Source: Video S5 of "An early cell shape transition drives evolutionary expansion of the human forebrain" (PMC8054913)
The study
The authors grow cerebral organoids from human, gorilla and chimpanzee stem cells and compare the early neural progenitor cells, including their shape and cell cycle, before neurons are made.

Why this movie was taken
It is one of a set of live recordings of human and gorilla organoids made for comparison. It shows a gorilla (G1 iPS line) organoid, untreated apart from labelling, beginning on day 4 after neural induction. Progenitor cells are sparsely labelled with GFP by a Sendai virus reporter (greyscale; bright means GFP, unlabelled cells are not visible). Single panel, SiMView light-sheet microscopy, one image every 5 min. The printed clock is hours:minutes relative to a reference time point chosen by the authors and runs from -03:35 to 25:50. Scale bar 20 µm.

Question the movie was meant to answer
What shape do individual labelled progenitors and their processes have over time, and do the cells divide, and when?

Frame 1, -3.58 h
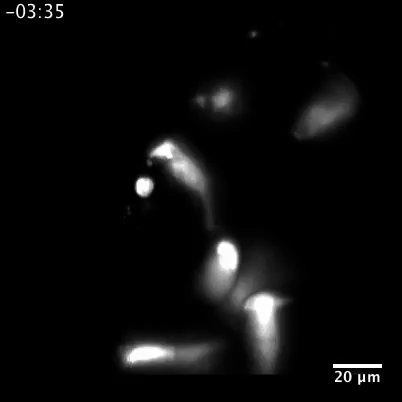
These are gorilla neural progenitors in a young neuroepithelium, the founder tissue that expands before neurons are made. In such epithelia, each progenitor spans from an apical surface, joined to its neighbours by junctions around a lumen, to a basal surface. Its nucleus travels along this axis with the cell cycle (interkinetic nuclear migration), usually reaching the apical side for mitosis. Early divisions mostly enlarge the progenitor pool, while later progenitors thin their processes as they become radial glia. Because the Sendai reporter fills only scattered cells with GFP, individual shapes can be followed inside a packed tissue whose other cells are invisible here. The recording asks how those shapes change and when cells divide.

At the start, several progenitors are already elongated and polarised. The central one has a broad body, a flared bright end and a thin process tapering from the other, spanning roughly 40 µm. Another is a stout column with a widened cap, perhaps an endfoot spread on a tissue surface; apical and basal cannot be assigned from GFP alone. Other cells are shorter or dimmer, partly because they lie out of focus. The compact 7 µm sphere is probably a cell fragment, though a rounded cell is possible. No division is evident yet.

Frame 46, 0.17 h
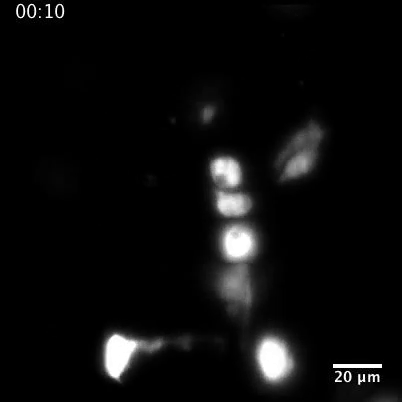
The central progenitor divides, and clock zero is its last rounded frame. Its connection to the flared end first thinned into a narrow neck while the body stayed elongated until -00:20. By -00:15 the neck and flared end had gone and the cell was nearly round, about 16-18 µm across. It cleaved between 00:00 and 00:05 into two compact daughters of similar size, so rounding to cleavage took about 20 min. Human neuroepithelial cells are known to retract their basal process at mitosis, whereas radial glia keep it (PMC5290330). The lost outer end fits that, although a process too thin to see is possible; spindle and chromosomes are unlabelled.

The paler outlying cell probably divided earlier: it rounded at -02:20, showed two bodies by -02:05 and two round ones at -01:35, and now has two elongated bodies side by side.

The stout column lost its cap and became an oval of about 14 × 18 µm, probably pre-mitotic rounding. Another progenitor gathered its body at one end, leaving a thin, beaded process about 35 µm long. The bright sphere beside the new pair stayed round for over two hours undivided, so roundness alone does not prove mitosis.

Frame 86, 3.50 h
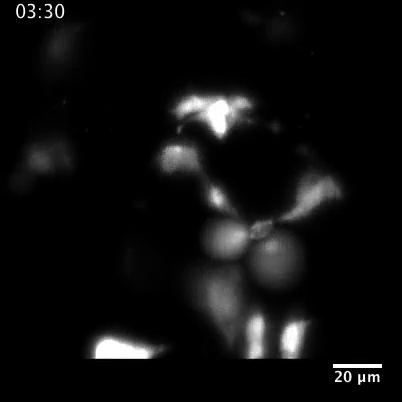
Three newly divided pairs are rebuilding elongated shapes while another cell may be dying. The central daughters began stretching by 00:20-00:25, so post-mitotic rounding was brief. By 03:30 the lower daughter has moved its bulk to the far end, leaving a thin process of about 30 µm with a local swelling. This fits nuclear migration away from a retained attachment, though the nucleus is unlabelled. Its sister stretched out to the bright neighbouring lobes by 00:35, spread broadly, then compacted among them, with no comparable process visible.

The stout oval cleaved between 00:15 and 00:25, confirming pre-mitotic rounding. The daughters briefly overlapped, then stood as two parallel columns, as if cleaved along their long axis.

The outlying pair's tapered tips point toward the same spot as the lower daughter's process, probably a shared apical surface. Beside it, the bright sphere enlarged to about 16 µm and broke into lobes, replaced by a small remnant and dim 18-22 µm balloons. Swelling membrane blebs that dilute GFP would explain this, though defocused cells may contribute.

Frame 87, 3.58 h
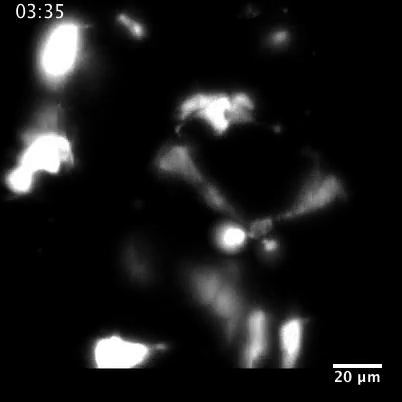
The progenitors themselves probably changed little in these five minutes; instead, the recording now samples a different depth of the organoid. Several cells that were barely visible become intensely bright together, in the same places, and the lower image boundary jumps too. GFP synthesis and maturation could not do this so fast, so these are probably existing labelled neighbours, not cells newly expressing the reporter, dividing or migrating in.

The new depth shows that the lower central daughter's body tapers continuously into its process, which still reaches the meeting point shared with the outlying pair's tip. That strengthens the case for a common attachment, probably apical. The paired columns remain side by side, and no new division is evident.

The two dim balloons now appear as a compact body about 10 µm across and a smaller fragment, so my earlier reading of swelling blebs is doubtful: they were probably defocused views of these bodies, although rupture cannot be excluded. Cell death remains possible but unproven.

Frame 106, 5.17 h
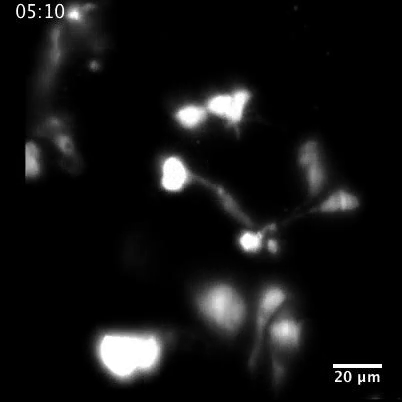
The progenitors are sorting their bulk away from their attachments while thin processes keep them anchored. The lower central daughter slimmed into a column by 04:25-04:40, then gathered its bulk at the far end, reaching a compact 10 × 14 µm body by 05:10. Its process, about 35 µm long with a swelling partway, still reaches the shared meeting point. This fits nuclear and cytoplasmic movement within a tethered cell. The late, abrupt brightening could reflect compaction or focus, and the notched body alone does not show division.

The outlying sisters' bodies have diverged, and one clearly keeps a thin process to the same meeting point. The paired columns became club-shaped, with bodies staggered and tails pointing the same way, so their earlier parallel arrangement is weak evidence for the cleavage plane.

Between these columns and the bright lower cell, a blurred column shortened from about 24 µm at 04:45 into an oval of about 17 × 21 µm by 05:10, a good candidate for pre-mitotic rounding. The bright lower cell lost its visible process after 04:25 and broadened into two lobes: possibly rounding or dividing, or two overlapping cells. No division is certain yet.

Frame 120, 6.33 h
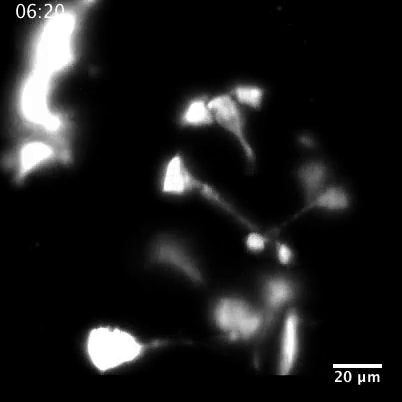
One progenitor probably divides while the others redistribute their bulk along stable tethers. The blurred oval between the paired columns and the very bright lower cell cleaved between 05:25 and 05:30 into two compact bodies. They drew apart, and by 05:55 the outer one had stretched away from the meeting point while a tail still pointed back to its partner. A third swelling appeared between them, so a neighbour overlaps, and blur keeps this from certainty. At 06:05 the inner material gathered into a rounded, two-lobed body.

The very bright lower cell shows bulk movement clearly: its two lobes became a capped column by 05:35, then the column thinned into a process. By 06:20 a body about 22 µm long trails a fine process of at least 20 µm, so I favour bulk withdrawal over the division raised earlier.

The lower central daughter changed from a notched body to a flat-ended wedge by 05:35 and held it, while its process stayed attached. This suggests spreading against an outer, probably basal, surface. In the nearby trio, the middle cell shows a process of about 20-25 µm pointing inward, consistent with a radial epithelium. The peripheral group repeatedly brightens and fades, probably from changing focus or depth rather than GFP expression.

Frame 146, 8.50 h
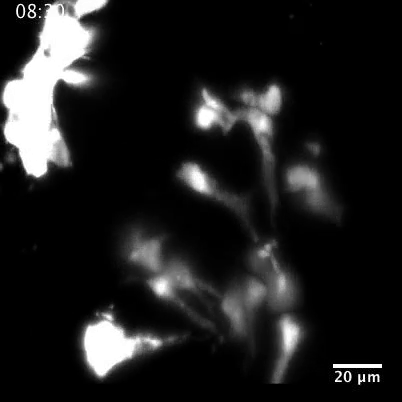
The progenitors remain radially organised while remodelling their outer ends, and no division is clear. The trio's middle cell strengthens the case for a rosette-like epithelium: its inward process reached the shared meeting point by about 07:25 and now runs roughly 45 µm from a small body. It could have extended, or a pre-existing thin process could have come into focus. Its outer end also spread sideways toward its neighbour.

The lower central daughter lost its flat wedge and became oval, with material swelling its process partway. Bulk may be returning inward, and any spreading against a basal surface was temporary.

The very bright lower cell raised an outward protrusion that curled into a thin arm by 07:25, then left beaded remnants, suggesting active membrane exploration or shedding. Its inward process thickened.

The rounded, two-lobed body near the paired columns opened between 06:30 and 07:10 into separate pieces around a dark centre; by 07:30 these were slender inward strands and an inner spindle. A second division there is possible, but overlapping cells could separate the same way. Beside it, the outer body born at about 05:30 kept its tail. These processes and the bright cell's point to a second spot, so the presumed apical surface may be extended rather than a single point.

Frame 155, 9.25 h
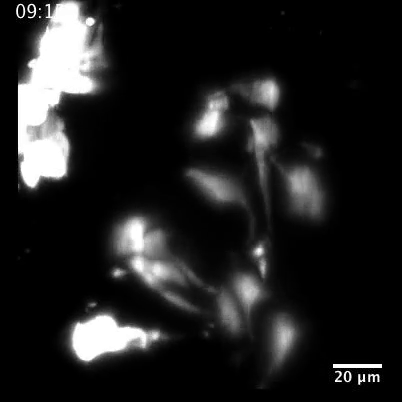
The lower central daughter is probably carrying its nucleus back toward the presumed apical surface, as the material swelling its process earlier hinted. Its oval outer body emptied into a slim arm by 08:55. By 09:15 a spindle-shaped bulge sits about 10 µm further inward, between a tapered outer tip and a process still reaching toward the meeting point. The cell thus appears to keep both ends extended while its bulk moves between them, as in interkinetic nuclear migration. The nucleus is unlabelled, and inward movement alone does not show that mitosis is imminent. A dim column that appeared beside the process around 08:55-09:05 could be part of this cell or another one.

The trio's middle cell gave up its sideways outer contact: the arch thinned by 08:45 and was gone by 08:55, yet the inward process persisted. Outer ends therefore remodel faster than inner tethers. The two parallel processes nearby also endure.

The saturated peripheral group separated into two masses joined by dim material, but saturation hides cell boundaries, so division cannot be inferred.

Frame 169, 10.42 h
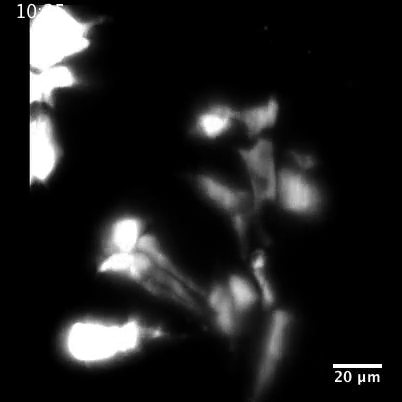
The progenitors keep shuttling their contents along their tethers, and none clearly divides. The trio's middle cell changes most: its bulk stayed near the outer end until about 10:00, then by 10:15 it filled the upper process, making a flared, dim column about 25 µm long above a faint thread. The dimming fits the cytoplasm spreading into a thinner sheet, although focus may contribute. A dark oval inside could be a vacuole or an overlying unlabelled cell; it does not identify the nucleus.

The lower central daughter's outer arm faded while a second swelling appeared further in, supporting continued inward transport, though a dim neighbour overlaps it. The cell beyond the meeting point slimmed from a spindle to a column roughly 35 µm long.

The trio's two-lobed member and the outermost body above the parallel processes became compact and bright. Rounding before mitosis is possible, but earlier bodies compacted without dividing. The peripheral group's gap widened as the image edge shifted, so it says little about division.

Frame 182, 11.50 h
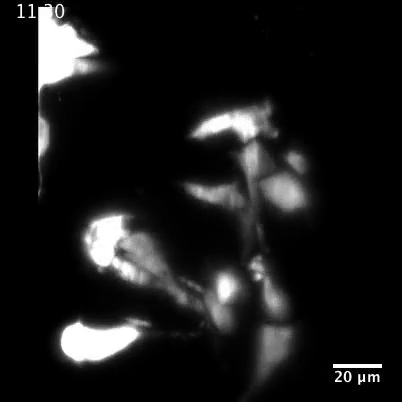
The progenitors are spreading and reshaping their outer ends while keeping their inward tethers, and the compaction seen earlier did not lead to visible division. The trio's two-lobed member thickened the bridge between its lobes by 10:55, then spread into an arched cap about 35 µm wide. The outermost body above the parallel processes likewise became a broad, flattened dome with dark pockets, perhaps vacuoles or folds. Both changes argue against the mitotic rounding I raised earlier.

The trio's middle cell narrowed from its dim, flared column through a spindle into a small wedge above a thicker process, so its broad shape was temporary. The lower central daughter still holds much of its bulk in the outer arm, which weakens my reading of steady inward transport.

Near the presumed apical region, one of two adjacent bodies became compact and brighter, making it a candidate for mitotic rounding, though focus could contribute. A thin, beaded process beside it also gained a bulb, probably cytoplasm or a nucleus moving along it.

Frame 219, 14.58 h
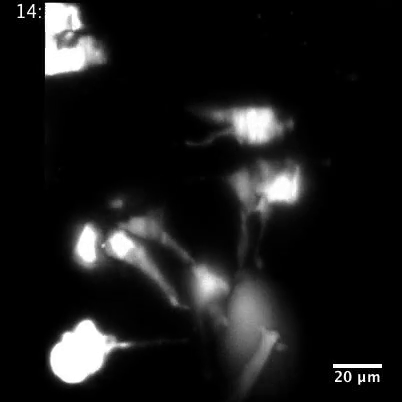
The progenitors are gathering their bulk at their outer ends and thinning their inward processes, again without a clear division. The two cells with parallel processes separated by 13:05; by 14:35 the lower has a bright outer body above a tapering process, roughly 35 µm in all. The very bright lower cell, elongated at 11:30, rounded into a lobed body about 22 µm wide but kept a thin tether. This fits outward bulk movement better than mitotic rounding.

The cell capping the parallel pair took a different course: its vacuole-like pockets persisted, it broke into lobes by 13:35, and a smaller body with loose fragments remained by 14:05. Blebbing or death is plausible, although part of it could have left focus.

In the trio, the capped cell drew together while sending out thin side arms, and the lower central daughter's outer arm shortened into a wedge above a fine tether. The mitotic candidate near the presumed apical region produced no resolvable daughters. The large dim oval beyond it is probably a defocused cell.

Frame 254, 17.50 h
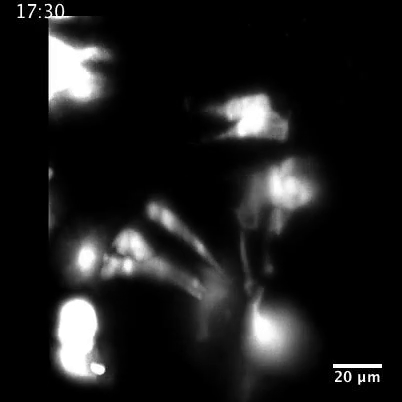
The progenitors keep moving their bulk along radial processes, while the lower of the two parallel cells proves to be at least two bodies. Separate inward strands were already visible by 15:05-15:35, before the bodies lay side by side at 16:05. No rounding preceded this, so two overlapping cells coming apart is more likely than division, although a division between frames is possible. By 17:30 one is a lobed body resting against the other's thick process. Their upper neighbour drew in its flared outer end and filled its process, becoming a slender column about 40 µm long.

The very bright lower cell's tether frayed, beaded and faded by 16:30, while its body lengthened into two lobes about 33 µm long. It may be detaching or preparing to divide, but this cell looked similar at 05:10 and then re-extended.

Near the presumed apical surface, the former mitotic candidate thinned into dim strands, further weakening that reading. The dim oval brightened into a teardrop with a process, supporting a cell coming into focus. The trio's tethers persist.

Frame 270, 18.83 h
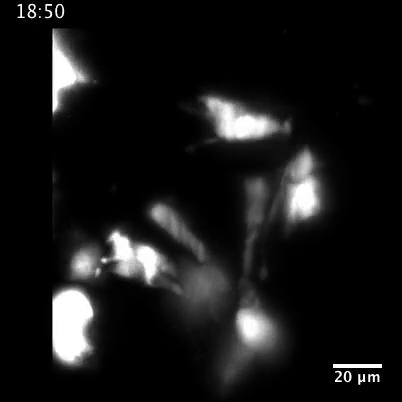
The lower parallel cell is moving its bulk inward, leaving a thin outer process. Its broad outer segment narrowed by 18:10 into a hooked filament 10-15 µm long, while bright material gathered further in beside its neighbour's body. This fits nuclear migration toward the presumed apical side, though the nucleus is unlabelled. Two inward tips stayed distinct until 18:35, supporting two overlapping cells rather than division. By 18:50 both bodies were jagged and the filament beaded, so process breakdown or early damage is possible. The upper column raised a mid-length bulge at 17:45-17:55 that soon subsided, without rounding.

In the trio's region, the arch formed by the lower central daughter and the bright lateral cell came apart by 18:25. The daughter became a slim column above its persistent tether. The lateral cell gathered into a compact body, and the middle cell's process, about 40 µm long and ending in a small bulb, now clearly runs to the narrow lobe at its outer side. The two tethers stayed separate throughout, which helps to keep these cells' identities apart.

The very bright lower cell regained no visible tether, yet its lobes did not separate; it became kidney-shaped, weakening the case for imminent division.

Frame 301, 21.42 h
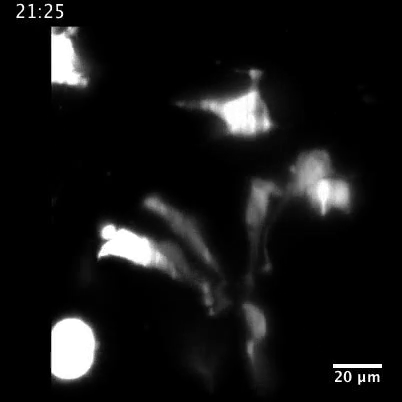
The progenitors keep shuttling their bulk along radial processes, and the lower parallel cell has recovered rather than broken down. Its jagged fragments merged by 20:05-20:35 into a smooth, bright outer body with a small bleb, while a dimmer neighbour stays beside its inward process. My earlier suggestion of lasting inward movement or early damage there was therefore wrong. The upper column's bulk sat at the outer end until 20:35, filled its middle by 21:00, then thinned again.

Beyond the meeting point, on the side away from the trio, two adjoining bodies became one sphere of about 15 µm at 20:30-20:40. Two overlapping shapes were visible at 20:50-20:55, then a spindle at 21:00, which pinched into a larger inner and a smaller outer piece by 21:10-21:25. Mitotic rounding and division are possible, but two bodies were already there, so overlap or focus could explain this.

The outermost cell compacted, then extended a side arm of about 20 µm and a flared outward stalk, probably exploring for contacts. The very bright lower cell lost its ragged protrusions between 21:00 and 21:25, becoming a smooth oval. It is now a stronger mitotic candidate, though saturation and the image edge hide its full outline.

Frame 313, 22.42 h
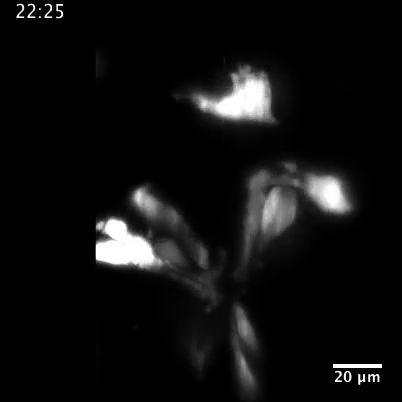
The progenitors keep moving their contents along tethers, and two division candidates become more interesting without being settled. Beyond the meeting point, the pinched spindle near the presumed apical surface resolved into two bodies by 21:30-21:35, which became slender and staggered, each about 20 µm long, by 22:05. They could be daughters of the sphere seen at 20:35. However, two bodies adjoined there before the sphere formed, so overlapping cells remain possible.

The very bright lower cell indented on opposite sides at 21:45, as a cleavage furrow might, but kept only one deep notch until 22:15 and showed no separate daughters before the shifted image edge removed it.

In the trio, the middle cell's dim outer body gave way between 22:15 and 22:25 to a 14 × 21 µm oval further inward, leaving outer fragments. Rapid translocation along its bulb-tipped process is likely, but a simultaneous depth change could also explain it. The bright parallel cell rounded by 21:45 yet kept its inward process, while its dim neighbour resolved into a separate oval.

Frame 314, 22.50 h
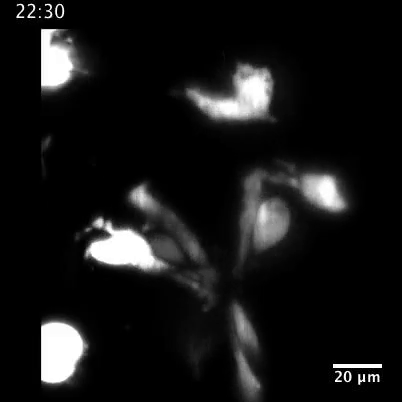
The trio's inner oval is probably a progenitor moving its nucleus rapidly toward the presumed apical surface. In five minutes its body shifted about 6 µm further inward relative to its neighbours and became rounder, opening a dark gap beneath the outer fragments. The adjacent column and bright lateral cell barely changed, which favours real translocation over the depth change I raised earlier, though some focus shift remains possible. In other neuroepithelia, fast apical movement occurs in G2, before mitosis, making this cell a division candidate, but the nucleus is unlabelled and no daughters are visible.

The bright parallel cell lost its roughly 9 µm outer bleb, leaving a beaded string, so the bleb was probably retracted or broken up. Its whole body is now visible as a single tapered oval with its inward process intact.

The moved image edge again exposes a large, notched body where the very bright lower cell lay; no separate daughters can be resolved. The two slender bodies below the meeting point persist.

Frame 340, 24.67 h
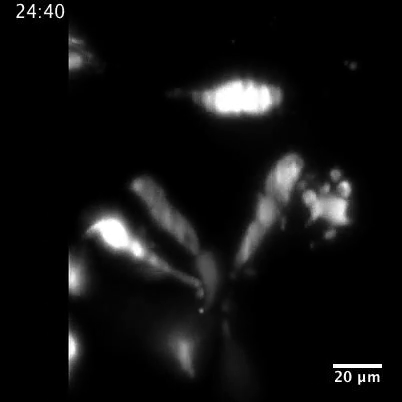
Two tethered progenitors divide within about 85 minutes. The trio's middle cell rounded to about 17 × 19 µm by 22:40, furrowed at 22:45 and was two round daughters, each about 11-12 µm, at 22:50, confirming it as a mitotic candidate. The rounded mother lay only about 4 µm from the bulb at the tip of its own inward process. The division therefore fits an apical position, and the presumed apical surface extends beyond the single meeting point. The daughters re-elongated by 23:35.

The neighbouring column, which appears to be the lower central daughter, then moved its bulk inward, formed a 12 × 18 µm oval by 23:55 and cleaved between 24:05 and 24:10 into two round bodies about 10-11 µm across. Two bodies remained further out, so the count rose to four, and the newer pair lengthened by 24:40. If its tether was followed correctly since clock zero, its cycle lasted about 24 h.

The trio's bright lateral cell began blebbing around 23:30 and is now ringed by separate spheres of roughly 4-6 µm, probably apoptosis. The outermost cell drew its arm into a compact spindle without dividing. The bright parallel cell spread into a cone, then slimmed, keeping its inward process.

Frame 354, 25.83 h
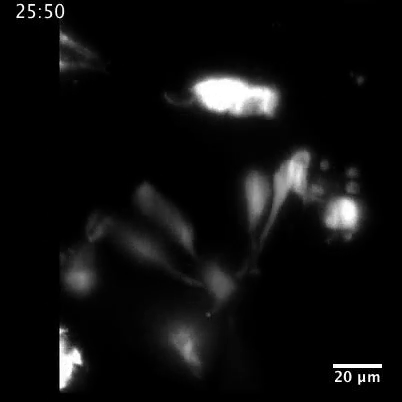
The trio's probable newborn progenitors are moving their bulk outward while keeping inward processes, as expected if nuclei move away from the apical side after division. The innermost body was still a slim column at 24:50. It probably swung outward by 25:05 and was a club about 10 × 20 µm beside its neighbours by 25:40. Its tail and a neighbour's thin process converge toward the meeting point. At least three bodies are distinguishable; the fourth may be overlapped.

At the meeting point, the slim, dim body shortened into a compact shape about 13 µm wide. Pre-mitotic rounding is possible, but no daughters appear.

The bright parallel cell shrank to a small bright core by 25:25, then only a dim column remained. The upper column also faded but partly recovered, so depth contributes; GFP leakage from a ruptured cell remains possible. The blebbing cell's core became rounder among its scattered fragments, supporting apoptosis. The outermost cell compacted, then lengthened without clearly dividing.

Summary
Gorilla progenitors behave here as tethered, radially arranged epithelial cells. Each keeps a thin process toward a presumably apical surface while its bulk shifts between inner and outer ends, as expected of interkinetic nuclear migration. The outlying cell probably divided at about -02:10. The central progenitor lost its outer end, rounded and cleaved between 00:00 and 00:05; the stout oval cleaved between 00:15 and 00:25. Daughters soon lengthened, and by 05:10 one was a compact body on a process of about 35 µm. A blurred progenitor probably divided between 05:25 and 05:30.

From then until about 22:40, cells alternated between columns, clubs and compact bodies, and remodelled their outer ends (arched cap and domed cell at 11:30, side arm at 21:25) without a clear division. The trio's middle cell then dropped its bulk inward and divided at about 22:45-22:50, and the neighbouring column divided between 24:05 and 24:10. By 25:50 slender bodies again trailed converging processes, while a blebbing neighbour was probably dying. Focus changes and saturation leave several other identities uncertain.

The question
The movie answers this largely. Progenitors are mostly elongated, about 30-45 µm long, with bodies that change between columns, wedges and clubs and inward processes that are often thread-thin (05:10, 11:30, 21:25, 25:50). They round for about 20 min before cleavage and begin to regain length soon afterwards. Four divisions are clear (00:05, about 00:20, 22:50, 24:10) and two probable (about -02:10 and 05:30). Others are possible near the paired columns at about 06:30 and beyond the meeting point at about 20:50; the saturated lower cell gave no clear daughters. The lower central daughter can be followed by its tether, with moderate confidence, from birth at 00:05 to division at about 24:10, a cycle of about 24 h. If the trio's middle cell is its sister, that cycle was about 22.7 h, but the sister merged with neighbours early. One lineage does not give a species average; human neuroepithelial cells in other work averaged 36 ± 7 h, with a shortest cycle of 23 h (PMC5290330).

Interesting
1. Outer ends remodel within minutes to hours, while several inner tethers persist for hours. Junctions may anchor the inner end while the outer end explores. I am fairly confident of the contrast but not of the polarity. Labelling ZO-1 and laminin alongside GFP, then perturbing actin or integrins, would test this.

2. The central progenitor lost its visible outer connection as it rounded, and the 22:45 mother rounded about 4 µm from the tip of its inward process. This resembles human neuroepithelial cells, which retract the basal process at apical mitosis, unlike radial glia (PMC5290330). My confidence is moderate, because a very thin outer process would be missed. A bright membrane reporter with live ZO-1 and histone in full 3D would show whether the process is retracted and how far mitosis lies from the apical surface.

3. Some bright cells blebbed or fragmented, most clearly the lateral trio cell from about 23:30. This could be developmental apoptosis, or stress from viral load or light. Death is probable; its cause is unknown. A live caspase reporter, compared across reporter doses, light exposures and unlabelled organoids, would separate these.

